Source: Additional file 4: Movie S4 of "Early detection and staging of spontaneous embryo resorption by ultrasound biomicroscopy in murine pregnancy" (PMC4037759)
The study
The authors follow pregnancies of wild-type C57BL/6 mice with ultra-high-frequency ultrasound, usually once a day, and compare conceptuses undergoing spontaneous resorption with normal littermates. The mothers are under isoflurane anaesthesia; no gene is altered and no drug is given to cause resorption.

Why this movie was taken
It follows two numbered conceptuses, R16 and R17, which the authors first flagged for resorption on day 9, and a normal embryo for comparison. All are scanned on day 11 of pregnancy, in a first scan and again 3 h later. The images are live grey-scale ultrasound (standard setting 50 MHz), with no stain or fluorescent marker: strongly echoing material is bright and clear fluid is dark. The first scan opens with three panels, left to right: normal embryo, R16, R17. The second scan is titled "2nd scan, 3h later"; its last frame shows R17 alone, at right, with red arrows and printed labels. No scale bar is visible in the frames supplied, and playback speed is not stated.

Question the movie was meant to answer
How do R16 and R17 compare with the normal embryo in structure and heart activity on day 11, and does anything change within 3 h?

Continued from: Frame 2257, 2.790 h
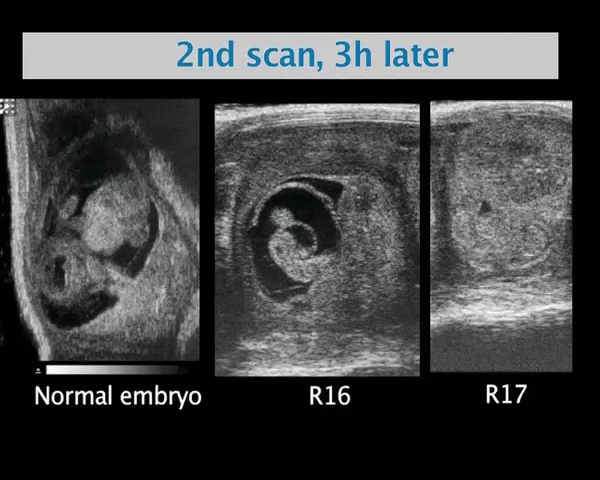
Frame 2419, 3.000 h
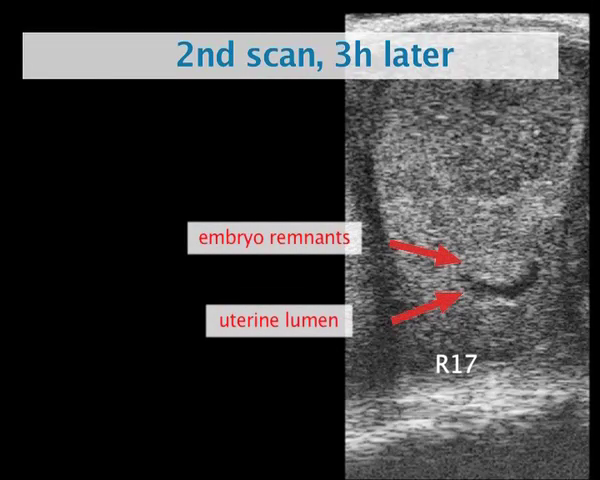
R17's embryo is now only remnants, according to the authors' label, so its chamber has probably emptied or collapsed within 3 h. The first scan showed a compact dead body and folded yolk sac in clear fluid; here the marked tissue blends into the surrounding site, with no distinct body or membrane. Such a rapid change fits bulk loss of fluid and degenerating tissue better than cell-by-cell clearance, though no process is visible.

The "uterine lumen" label marks the thin dark crescent directly under the remnants. That position makes expulsion a serious alternative to compression in place: in histology of this study series, the wall of other failing conceptuses ruptured and dead embryos passed into the lumen, and one such opening had looked on ultrasound like a thin fluid layer that did not surround the embryo (PMC6953269). No breach or expelled body is seen here. In normal mouse pregnancy the lumen reopens opposite the placental side, which would also place it here without any rupture. The slit comes and goes with the sweep. The darker tissue further from it may be placenta or clotted blood.

R16 kept its body and effusion, and the normal embryo its form, until they faded from view. R16's heartbeat remains unresolved.

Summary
A mouse embryo on day 11 depends on its beating heart, yolk sac and forming placenta, all enclosed in maternal decidua. Frame-derived times do not measure elapsed biology: short clips are replayed, and the real interval is the 3 h between scans, a cut falling between 1.558 and 1.605 h.

In the first scan, the normal embryo nearly filled its amnion, with a heart beating in a close-fitting pericardium (0.436–0.818 h). R16 was a stunted embryo with a greatly distended pericardium, a rounded amnion and a scalloped yolk sac (0.826–1.340 h). R17 was a small, compact embryo in clear fluid, labelled dead, with a folded yolk sac (1.558 h).

After 3 h, the normal embryo kept its form beside a placenta labelled as having blood flow (2.151–2.353 h). R16 kept its body and effusion, though its yolk sac looked smoother (2.610 h). R17 was labelled as remnants beside a slit of uterine lumen (3.000 h), so its chamber had probably collapsed or emptied.

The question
The movie answers partly. Structure is clear: the normal embryo is bulky with little surrounding fluid (0.818, 2.151 h), R16 is stunted with pericardial effusion but retained membranes (1.340, 2.610 h), and R17 is a compact dead embryo (1.558 h). Within 3 h only R17 changes substantially, to remnants (3.000 h). However, some first-scan sections of R17 also looked nearly solid (0.000, 0.826 h), so the loss rests on the several planes of one replayed second-scan pass and the authors' label.

Heart activity is visible in the normal embryo in the first scan: a lobe of the heart draws in from the pericardium and refills while its surroundings change far less (0.436–0.818 h). R16's probable heart shows no comparable movement in a brief steady stretch (0.000–0.358 h), but a slow or hidden beat is not excluded. R17's death and normal placental flow come from labels, and no beat could be separated from section changes in the second scan.

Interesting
R16 on day 11 resembles R17 on day 10, when the authors' scan showed R17 with a labelled heart in a large, fluid-filled pericardium; R16's heartbeat was then labelled normal. Another failing embryo, R15, is described by the authors as having excess pericardial fluid and a greatly reduced heart rate. Effusion with a slowing heart may therefore be a common step before death, reached a day later in R16. I am confident of R16's effusion, but not that it caused the failure. Doppler every few hours from day 9 could show which comes first.

R17's fluid chamber seems to vanish within 3 h, and its remnants lie directly beside the uterine lumen (3.000 h). Rupture with expulsion into the lumen, documented by histology in other resorptions of this series (PMC6953269), could be as likely as compression in place. I am moderately sure of the loss, but not of its mechanism. Continuous volumetric imaging followed by serial sections through the capsular decidua would separate these.

The later histology lists a resorption numbered R16, collected on day 11, as an "empty cup" with its embryo gone (PMC6953269), yet here R16 still has an embryo at the second scan (2.610 h). If the numbering is the same, its loss would have followed within hours. My confidence is low, since a labelling difference or loss during collection could explain it. Scanning until collection and fixing the whole uterine segment would test this.

